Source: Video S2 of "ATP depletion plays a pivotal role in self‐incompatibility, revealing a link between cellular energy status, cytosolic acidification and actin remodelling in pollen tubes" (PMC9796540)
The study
The authors use Arabidopsis thaliana pollen carrying the poppy (Papaver rhoeas) pollen self-incompatibility determinant PrpS to ask how cellular ATP, cytosolic pH and the actin cytoskeleton are related during the self-incompatibility response. They use live imaging, ATP assays and drug treatments.

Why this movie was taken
It tests the effect on the pollen tube of lowering ATP artificially, without the self-incompatibility stimulus. One pollen tube of the 'rapid' line (PrpS1 with Lifeact-mRuby2), grown in vitro in liquid medium, is treated with 15 mM 2-deoxyglucose (blocks glycolysis) and 10 µM antimycin A (inhibits mitochondrial electron transport). Single panel, greyscale, apparently transmitted light; no fluorescent marker is shown. The printed clock runs from -00:52 to 02:10, read as min:s, which with 183 frames is about 1 s per frame. Time zero is probably drug addition, but the paper does not say so. Scale bar 5 µm.

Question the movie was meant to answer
Does the drug treatment change the growth of the pollen tube tip, and if so, when?

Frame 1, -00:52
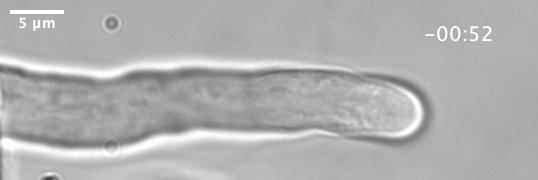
The cell is a single Arabidopsis pollen tube, about 6 µm wide, that elongates only at its dome. From other work, pollen tubes extend when turgor stretches a soft, pectin-rich apical wall while exocytosis supplies new membrane and wall material. Myosin carries vesicles along actin cables in the shank to the apex, and a dynamic actin fringe just behind the tip helps direct their delivery. Much of this runs on ATP: myosin stepping, actin turnover, vesicle fusion, and the plasma-membrane H⁺-ATPase that supports ion gradients and turgor. The drugs should close both main supply routes, 2-deoxyglucose at glycolysis and antimycin A at mitochondrial complex III, so the test is how long the tip can advance once ATP production fails, with no self-incompatibility signal present.

At -00:52, probably before the drugs, the tube looks healthy. Its apex is a smooth, symmetrical dome with no swelling or burst, and cytoplasm fills the tube up to the tip, with no sign of plasmolysis. Fine granular texture, probably organelles and vesicles, extends toward a smoother extreme apex, consistent with a tip-growing cell. The gently wavy flanks probably record earlier fluctuations in growth. A single frame cannot show growth or streaming, so the position of this dome is the baseline for both.

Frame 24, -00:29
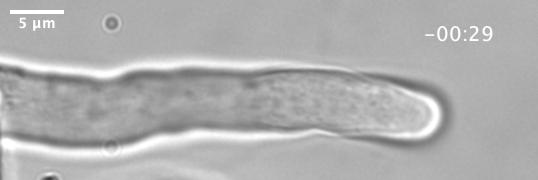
The pollen tube is growing at its tip, so the ATP-dependent growth machinery appears to be working before the probable drug addition. The apex advances about 1.7 µm in 23 s, roughly 4 µm/min, while the bumps along the shank walls stay put, so new surface is added only at the dome. Advance seems faster in the first 12 s than afterward. That may be a normal growth fluctuation and sets a caution for judging later slowing.

The dome also becomes narrower and slightly lopsided, with one flank flattening into a shoulder behind a blunt apex. Probably secretion and wall yielding have concentrated on a smaller, slightly off-centre patch, as in tubes that adjust their direction or diameter; with no marker, this is inference. The granular cytoplasm keeps rearranging and follows behind the smoother apex, consistent with active organelle transport, although individual granules cannot be followed well enough to show the streaming route.

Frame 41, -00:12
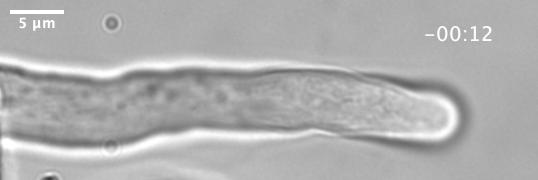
The pollen tube keeps elongating and speeds up a little before the probable drug addition. Its tip advances about 1.6 µm in 17 s, between 5 and 6 µm/min, without a pause. The slower advance in the previous interval therefore looks like an ordinary growth fluctuation, and a brief dip after time zero will not by itself show ATP loss.

The dome is now laying down a narrower tube, about 4.5 µm across. The shoulder on one flank has become a shallow concave bend that stays roughly in place while the rounded apex moves beyond it. Older wall has probably stiffened there, as pectin de-esterification and calcium cross-linking do in other pollen tubes, leaving only the smaller apical patch to yield to turgor.

Dark granules in the shank change position every few seconds, and the subapical cytoplasm is briefly streaked lengthwise, consistent with transport along actin cables, though focus shifts could contribute. The extreme apex stays smooth, so the cytoplasm remains polarised.

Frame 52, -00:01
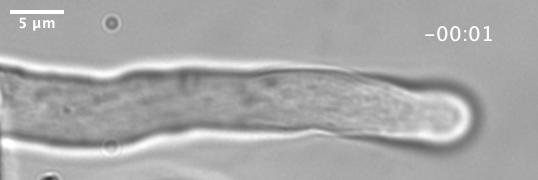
The pollen tube is still growing, slightly faster than before, as the clock nears zero. Its tip advances about 1.2 µm in 11 s, or 6 to 7 µm/min, with no clear pause, so secretion and wall yielding appear to keep pace with turgor. The pre-zero record therefore ranges from about 4 to nearly 7 µm/min, and an energy-related effect should show as a sustained fall below that range.

Meanwhile the apex rounds out and perhaps widens slightly beyond the concave bend, which stays in place. The yielding patch has probably broadened a little after its earlier narrowing, an ordinary readjustment of tube diameter rather than swelling from failed polarity.

A smooth apical zone persists as the tip advances, with granular cytoplasm moving up behind it. Shank granules still shift within seconds, as expected if actin-based transport remains supplied with ATP, though neither actin nor ATP is measured here.

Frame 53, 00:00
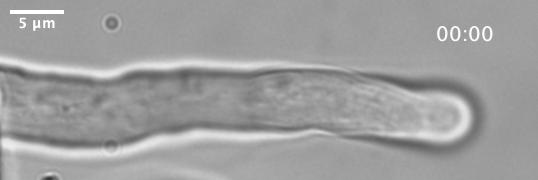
The pollen tube does not visibly change form in this second, so its shape at the printed zero is the reference for any drug effect. Its apex keeps the same rounded outline and smooth extreme tip. At the preceding rate of 6 to 7 µm/min it would add only about 0.1 µm in a second, too little to tell growth from a pause here.

The whole field dims by about a tenth, in a movie that was steady until a second earlier, as if something had shaded the light above the dish. That supports reading zero as the moment the drugs are added. The shank granules look softer for the same reason and stay close to where they were.

If the drugs arrive now, an immediate response is not required. Antimycin A must cross the plasma membrane and reach mitochondrial complex III. 2-Deoxyglucose must be taken up and phosphorylated by hexokinase, a step that itself spends ATP. The cell's existing ATP, and vesicles already at the apex, could probably support growth briefly, so the delay before a sustained slowing is what to measure next.

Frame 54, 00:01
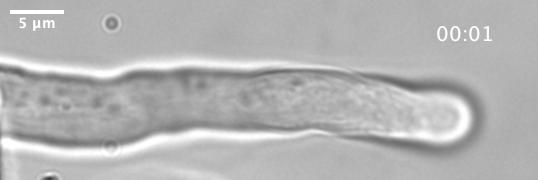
The pollen tube shows no change in form in the first second after the printed zero. Its apex holds the same position and rounded shape, with no swelling, bursting or shrinkage away from the wall. Turgor and wall integrity therefore appear intact, but growth at the earlier rate would add only about 0.1 µm, so this frame cannot show whether extension continues.

The field has brightened again, to slightly above its earlier level, so the shading lasted only about two seconds, as expected for a brief addition of liquid. Several dark shank granules, probably organelles, are clear again; most lie within about half a micrometre of where they were faintly visible at 00:00. They are therefore largely the same organelles seen in better light, with small shifts that fit continued transport, rather than a sudden rearrangement. A drug effect on transport cannot be read from one second. ATP made before treatment would probably still be available this early.

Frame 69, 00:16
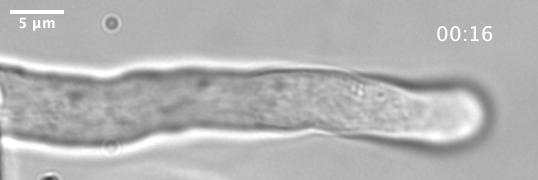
The pollen tube keeps growing for at least 16 s past the printed zero, so any fall in ATP is not yet enough to stop extension. Growth first falters: for about 5 s the tip advances at only about 2.5 µm/min, then recovers to near 5, for about 1 µm in 15 s. A dip that begins with the addition and reverses is probably too quick for ATP loss. Mechanical or osmotic disturbance from the added liquid is more likely, though an ordinary fluctuation is possible. Remaining ATP and vesicles already at the tip probably sustain the recovery.

The apex becomes broader and blunter, bulging a little on one flank beyond the concave bend. The yielding wall patch has probably widened or shifted sideways.

Organelles travel both ways, as in the reverse-fountain streaming described in pollen tubes [PMC7178406]. What appears to be one granule runs tipward along that flank at nearly 1 µm/s, then slows to about 0.3 µm/s and lingers behind the smooth apex; another, farther back, runs rearward at about 0.4-0.5 µm/s. The first run fits myosin-driven delivery ending near the subapical actin; one granule stopping there is not evidence of ATP shortage.

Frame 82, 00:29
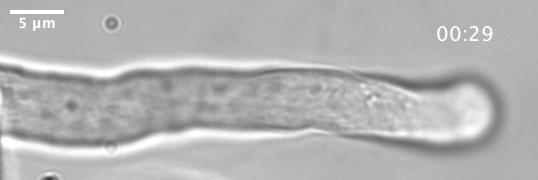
The pollen tube is still extending about half a minute past the printed zero, but it is now slowing. Its tip advances about 0.8 µm in 13 s, falling from 4-4.5 µm/min at the start to about 3 by the end. The final rate is just below the slowest untreated stretch, so this may be the start of an energy effect, although a few seconds cannot separate it from a natural fluctuation.

The apex is now expanding sideways almost as fast as it advances, bulging on the flank beyond the concave bend and forming a shallow neck there. The yielding wall patch has probably shifted toward that flank, turning the tip. Looser focusing of secretion as energy falls is possible, but the tube also reshaped itself before zero.

Organelle transport is slowing too. The fine grain of the cytoplasm persists longer from one second to the next than it did before zero, in the shank and subapex alike. One dark shank granule stays nearly still for at least the last 6 s, and a bright subapical granule creeps tipward and then holds behind the smooth zone. Myosin short of ATP would do this; a small focus change could add to it.

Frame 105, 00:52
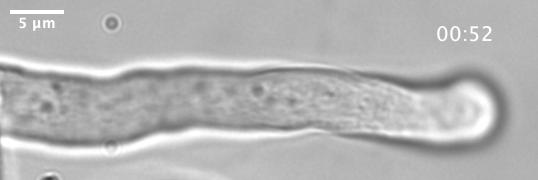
The pollen tube coasts to a stop, the first change that falls clearly outside its untreated range. Its tip gains only about 0.3 µm in 23 s: about 2 µm/min until 00:33, below 1 until about 00:40, then nothing measurable. The bulging flank expands by a similar amount and stops with it, so wall yielding ends over the whole dome. A fade over roughly 20 s fits drug entry and falling ATP, after which vesicle delivery, fusion or wall loosening probably fails. Addition stress or a long natural pause remains possible until the arrest proves lasting.

The dome neither bursts nor shrinks from the wall, so gross turgor loss is unlikely.

The subapical organelles now move away from the tip. A bright granule that had been held behind the smooth apex retreats from about 00:38 at up to 0.5 µm/s, and others follow more slowly. With growth stopping, tipward delivery probably no longer balances the rearward stream. The fine cytoplasm also shifts more slowly than before zero, roughly half as fast, so motility is reduced but not abolished.

Late in the interval the smooth apex acquires faint internal texture and a sharper rim. Organelles may be entering the vesicle-rich zone, but a focus shift could produce the same look.

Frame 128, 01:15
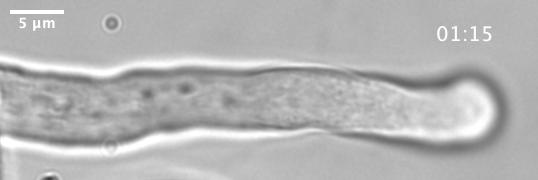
The pollen tube's growth arrest is holding: its tip makes no measurable advance in these 23 s, extending the standstill to about 35 s. At even the slowest untreated rate it would have gained about 1.5 µm. A lasting ATP effect now looks more likely than an ordinary pause, though one tube without a mock addition cannot exclude stress from drug addition. The dome and neck keep their shape, so the wall is no longer yielding noticeably, while turgor has not collapsed.

Organelle transport continues but is slow and uneven. One large shank granule moves tipward at about 0.3-0.4 µm/s late in the interval, while its neighbour barely moves. The rearward clearing of the subapex goes on: a large granule that led the cluster there backs away at about 0.2 µm/s and fades in contrast as it goes, leaving a fine, uniform grain ahead of it. Rearward streaming therefore removes at least some of these organelles, and tipward delivery is not replacing them, although focus could hide others.

The apex looks smooth again, which weakens my earlier suggestion that organelles were invading it; polarity has not visibly broken down.

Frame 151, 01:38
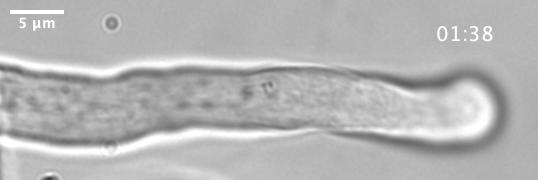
The pollen tube's arrest now reaches about a minute: its tip again makes no measurable advance and the dome and neck are essentially unchanged, so growth has not restarted. This strengthens the case for a lasting ATP effect over a natural pause, although a response to drug addition itself remains possible. The wall neither bursts nor pulls free of the cytoplasm, so turgor is probably retained.

Organelle transport persists in both directions without growth. What seems to be one granule runs about 8 µm tipward at about 0.4 µm/s, and a second follows at 0.3-0.4 µm/s. A third creeps about 1 µm tipward, then reverses and runs 3-4 µm rearward at about 0.3 µm/s, so it is turned back rather than lost. These speeds are only a little below the roughly 0.5 µm/s of a few large granules before zero. The finer cytoplasm gives the clearer sign of low energy: it still shifts about half as fast as before treatment. Probably some motors and tracks still work while overall motility is reduced.

None of these granules enters the fine-grained zone covering roughly the last 20 µm, so large-organelle delivery stops short of the tip here.

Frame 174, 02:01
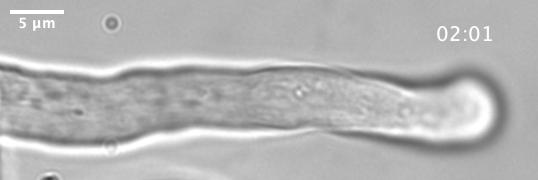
The pollen tube remains arrested: its tip makes no measurable advance, extending the standstill to about 80 s, and the dome and neck keep their shape. The wall has therefore neither resumed yielding nor burst, and turgor is probably retained.

Organelles still make a long run toward the silent tip. What seems to be one granule travels about 10 µm tipward through the subapex in 17 s, near 0.6 µm/s, and slows only at the neck, about 8 µm behind the apex. Other organelles stall: a subapical pair moves tipward at about 0.25 µm/s, then barely creeps, and a shank granule covers about 2 µm in 4 s, then slows to near 0.1 µm/s. Limited ATP for myosin could cause such stalls, though healthy organelles also pause, and the fine cytoplasm as a whole still moves more slowly than before zero.

This run weakens my previous reading that delivery stops short of the tip: at least some actin tracks and motors still work up to the neck. Growth therefore probably fails at later steps, such as vesicle fusion or wall loosening, or because too little material arrives, although secretory vesicles are too small to see.

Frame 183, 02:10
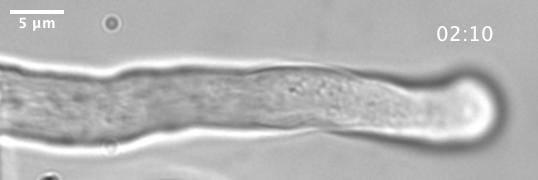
The pollen tube ends the movie still arrested: its tip has not measurably advanced since about 00:40, a minute and a half, and the dome has neither burst nor shrunk. Its bulged flank shifts outward by no more than about 0.2-0.3 µm over that time. The drug treatment is therefore followed by a growth stop after 30-40 s, probably from ATP depletion, although one tube with no mock addition or ATP readout cannot prove the cause. The record is also too short to call the stop permanent: lily pollen tubes whose respiration is blocked stop for a few minutes and then resume more slowly [PMC9763403].

Organelle motility outlasts growth to the end, at a reduced level. A shank granule that had almost stalled stays put until 02:04, then runs tipward at 0.3-0.5 µm/s until at least 02:08, so that stall was a pause rather than failed myosin. A granule at the neck holds still for about 5 s and then fades, perhaps out of focus. The fine cytoplasm keeps shifting at about half its rate before zero. Some ATP and usable actin tracks probably remain, so growth seems more sensitive than bulk transport, perhaps at secretion or the apical actin, neither of which is visible here.

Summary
A pollen tube elongates when turgor stretches its soft apical wall while secretion supplies new wall and membrane. From other work, this depends on ATP for myosin-driven transport, actin turnover, vesicle fusion and proton pumping. From -00:52 to -00:01 this tube advances about 4.4 µm, at 4-7 µm/min, adding surface only at its dome. It narrows and forms a concave bend, so it was already adjusting its shape. At zero the field dims for about two seconds, which supports drug addition then, and growth dips to about 2.5 µm/min for some 5 s before recovering to near 5. From about 00:20 it fades, passing about 3 µm/min before 00:29, and stops by about 00:40. It does not resume by 02:10. As it slows, the apex bulges toward one flank, leaving a shallow neck. The arrested dome neither bursts nor pulls in, so turgor and wall integrity are probably retained. Cytoplasmic movement slows over the same seconds, to roughly half its earlier rate, but does not stop: organelles clear rearward from the subapex, and some later run tipward at 0.4-0.6 µm/s, one as far as the neck.

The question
Yes, growth changes: the tip slows from about 00:20 and stops 30-40 s after the printed zero. The 00:16 frame shows growth within the untreated range, 00:29 shows slowing, 00:52 shows the stop, and 01:15, 01:38, 02:01 and 02:10 show it lasting a minute and a half. A normally growing tube in the same paper's Video S3 advances at every 15 s step for two minutes, so such a stop is not routine, but that tube had no mock addition. The movie answers whether and when for this tube; why, only partly. Antimycin A at this dose lowers ATP in such tubes when measured at 20 min [PMC13098185], much later than this arrest, and other glycolysis inhibitors suppress Arabidopsis tube growth without lowering cytosolic ATP [PMC9763403]. With no ATP readout, mock addition, single-drug treatment or washout, stress from addition or another drug effect remains possible.

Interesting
First, growth stops while organelle motility only slows, by about half, in shank and subapex together. Growth may need more ATP than myosin transport, or may fail at secretion or apical actin. I am confident that motility persists and fairly confident that it slows, since the change is gradual after zero; a focus shift could contribute. Track organelles in treated and mock tubes alongside an ATP sensor, Lifeact and a secretory vesicle marker.

Second, growth fades over about 20 s rather than switching off, and the dip at zero recovers first. The dip may be mechanical or osmotic, and the fade a supply running down. I am fairly sure of both time courses, but it is one tube. Image many tubes with ATP and pH sensors, adding medium alone or varying the dose, to see whether the dip follows addition and the fade follows ATP.

Third, the arrested tip keeps its bulged shape and mostly smooth apex, while granules retreat from the subapex and later return. Polarity may be held in place rather than lost; the retreat is clear, but what it means is a guess. Test with apical ROP and pectin markers, then wash out the drugs and see whether and where growth restarts.

